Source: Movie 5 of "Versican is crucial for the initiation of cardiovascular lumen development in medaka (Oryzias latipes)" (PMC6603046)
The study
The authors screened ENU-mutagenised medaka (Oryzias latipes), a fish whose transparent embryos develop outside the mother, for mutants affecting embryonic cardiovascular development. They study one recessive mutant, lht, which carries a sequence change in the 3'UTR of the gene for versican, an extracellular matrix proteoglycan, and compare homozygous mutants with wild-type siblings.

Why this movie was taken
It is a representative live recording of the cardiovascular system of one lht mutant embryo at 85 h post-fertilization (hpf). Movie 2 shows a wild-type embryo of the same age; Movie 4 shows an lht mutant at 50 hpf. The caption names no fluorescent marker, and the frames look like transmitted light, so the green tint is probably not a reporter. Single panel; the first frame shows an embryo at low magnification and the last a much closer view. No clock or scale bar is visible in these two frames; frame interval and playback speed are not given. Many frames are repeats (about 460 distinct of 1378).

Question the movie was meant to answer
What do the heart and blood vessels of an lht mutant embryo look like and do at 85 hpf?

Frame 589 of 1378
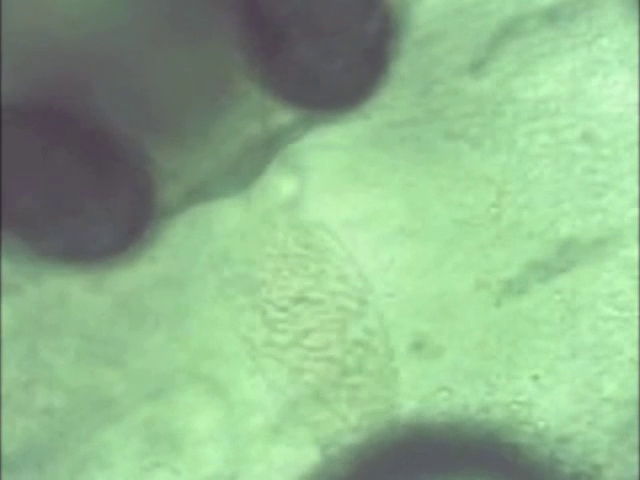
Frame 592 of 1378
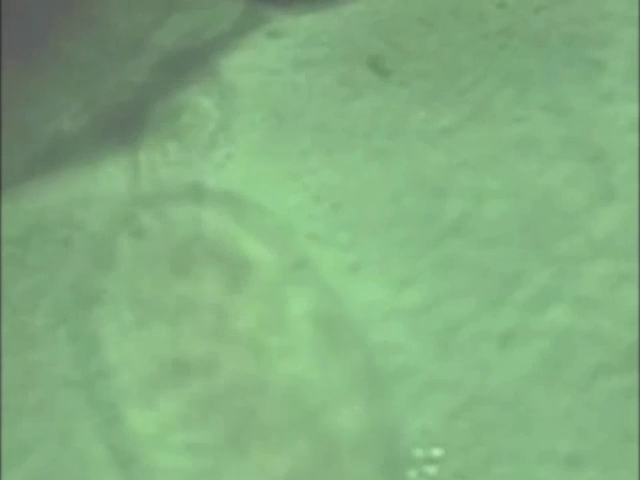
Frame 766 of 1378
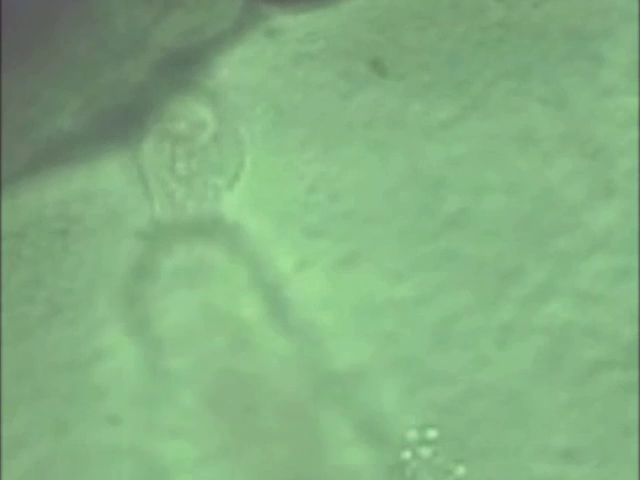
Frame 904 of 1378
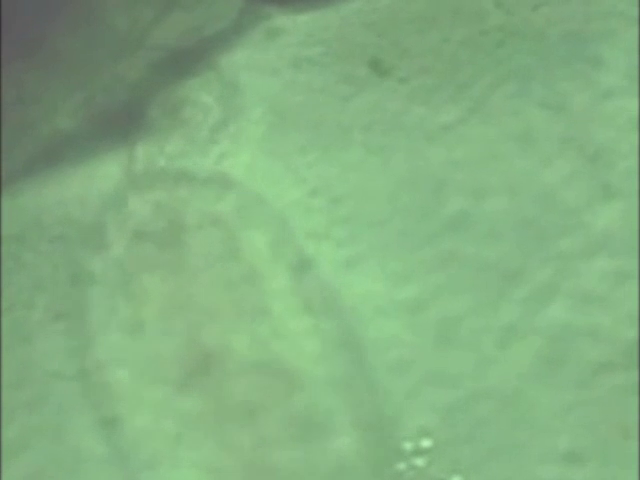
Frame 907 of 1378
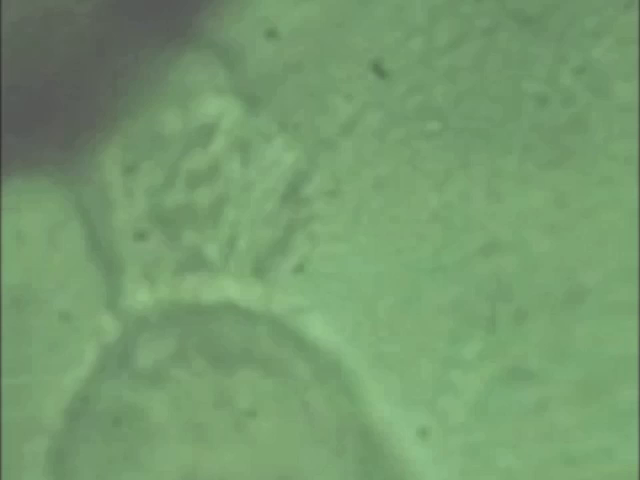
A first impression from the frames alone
Atrial contents may be pushed back toward the inflow as the atrium contracts. Seen: in the relaxed atrium (748, 787) dark patchy shading reaches well toward the head end. In the narrowed atrium (766) the head-end arch is clear and the dark patch lies nearer the yolk end, while the ventricle shows no comparable patch. The head end also looks clear in the narrowed atrium at 1378, though that frame is blurred. Inference: part of the atrial contents may slosh backward rather than cross into the ventricle, which would explain vigorous beating with no visible forward stream. Established knowledge: an embryonic heart with poor inflow or atrioventricular closure can regurgitate. Shading from an out-of-focus wall is the main alternative.

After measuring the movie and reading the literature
Blood in a dead-ended embryonic heart probably backs up
In one mutant medaka embryo each squeeze of the heart runs forward toward the head and empties much of the large chamber, but the small chamber ahead looks far too small to take that volume, so most of the blood probably runs back toward the veins, although no cell was seen doing so.

No cell was followed, so backflow is inferred, from one embryo. The test that would settle it, labelled cells or beads at the inflow, cannot be run on this movie.

The observation holds. Folding the fixed-camera segment 595-904 on its 13-frame beat, a red/green index of blood colour falls in the head half in 20 of 20 beats, and falls less in the yolk half in 19 of 20. The background is flat, and the change is larger in green than in red light, as expected for blood rather than neutral wall shadow.

The reader's picture of a patch pushed yolkward does not hold. The yolk half pales too, in 20 of 20 beats, and first. Narrowing runs from yolk to head in 13 of 13 levels, and the redness minimum follows that order in 8 of 9. Frame 766 falls late in the wave, when the head end is narrow and the yolk end is refilling. That still does not by itself show backflow.

Backflow remains the best inference, from volume. The visible atrium loses about half of its estimated volume per beat, and the yolk half swells again while the head half is still emptying. The small distal chamber can take only a few percent of that (read by eye from two frames). In projection the tube never pinches shut. These volumes assume circular sections.

Some results go the other way. The distal chamber becomes slightly redder as the atrium narrows, with an amplitude of 0.0069 against a shuffled limit of 0.0062, so some blood may enter it. Its short light path makes that colour test weak. The same measure gives 0.0864 in the wild-type ventricle, but that segment has jumps and tissue motion. The wave direction assumes the beat is not aliased.

The paper supplies the end condition: peristaltic beating, no circulation, closed outflow, and beads retained in the heart tube of other lht embryos at 4 dpf. Fig. 3D shows what appear to be blood cells beside the closed outlet. I found no statement or plot of backflow in the passages and figures opened; Figs 2 and 4-6 were not viewed.

The nearest known case is zebrafish prkd2, where complete outflow stenosis leads to retrograde flow. Cold-raised medaka also show back-and-forth flow. What is left as new is the forward wave and volume mismatch in this one mutant heart. The cause is untested, and none of the five other movies could test direction.

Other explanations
A. Only chamber thinning or out-of-focus wall makes the head end look clear. FOR: redness tracks width, and both halves pale in 20 of 20 beats, so the colour change alone does not show backflow. AGAINST: the signal is stronger in green than red (0.0535 vs 0.0197), unlike neutral shadow; and volume lost in projection must go somewhere unless the chamber deepens in z (not measurable here). As the account of the still-frame cue: 0.6. As an alternative to backflow: 0.13. B. A substantial share of blood crosses into the distal chamber and on. FOR: that chamber enlarges as the atrium narrows and gets slightly redder. AGAINST: size mismatch; closed outflow, retained beads and no circulation in the paper. 0.08. C. A retrograde contraction (head to yolk) drives contents back. AGAINST: 13 of 13 width levels and 8 of 9 colour levels run yolk to head. Caveat: the direction would reverse if the rate were aliased (a true rate ~3.3 times higher), which I judge implausible but did not test. 0.03. D. Drift, splice or duplicate frames. AGAINST: flat background, no cut between 595 and 904. 0.01.

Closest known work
Nearest: PMC7969590 (opened, passages): zebrafish prkd2 s411 mutants develop complete outflow stenosis that leads to retrograde ventricle-to-atrium flow. Same: blocked outlet, then reversal. Differs: gene, species, and a distinct atrium, AV canal and ventricle. PMC3936829 (opened, passages): medaka Hd-rR raised at 15 C show back-and-forth blood flow in the heart, and controls have some retrograde flow until st. 33. Same species and behaviour; different cause, circulation present. PMC2773122 (abstract; passages opened): considerable regurgitation before valves form is normal in zebrafish. PMC6603046 (source, opened): same mutant, peristalsis and closed outflow; no backflow statement found. Left as new: only the forward wave timing and the volume mismatch in one lht embryo.

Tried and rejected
Absolute grey shading was replaced by the red/green ratio, since focus and walls dominate grey level. Single-cell tracking was not attempted (about 4.3 samples per beat; phase ordering mixes beats). Redness maps of the lower-zoom segments were dominated by fixed background colour and the oil drop and did not show the effect clearly. Movie 4 folding gave no blood signal. The wall trace has outliers (e.g. widths 111, 53, 94 in neighbouring bins at s=0.12), so volumes are approximate. The WT control is imperfect: the segment has 7 frame-to-frame jumps, its heart is larger and moves in the box, and its inflow-side box changes as much (0.0885) as the ventricle (0.0864), so part of that signal may be tissue motion.

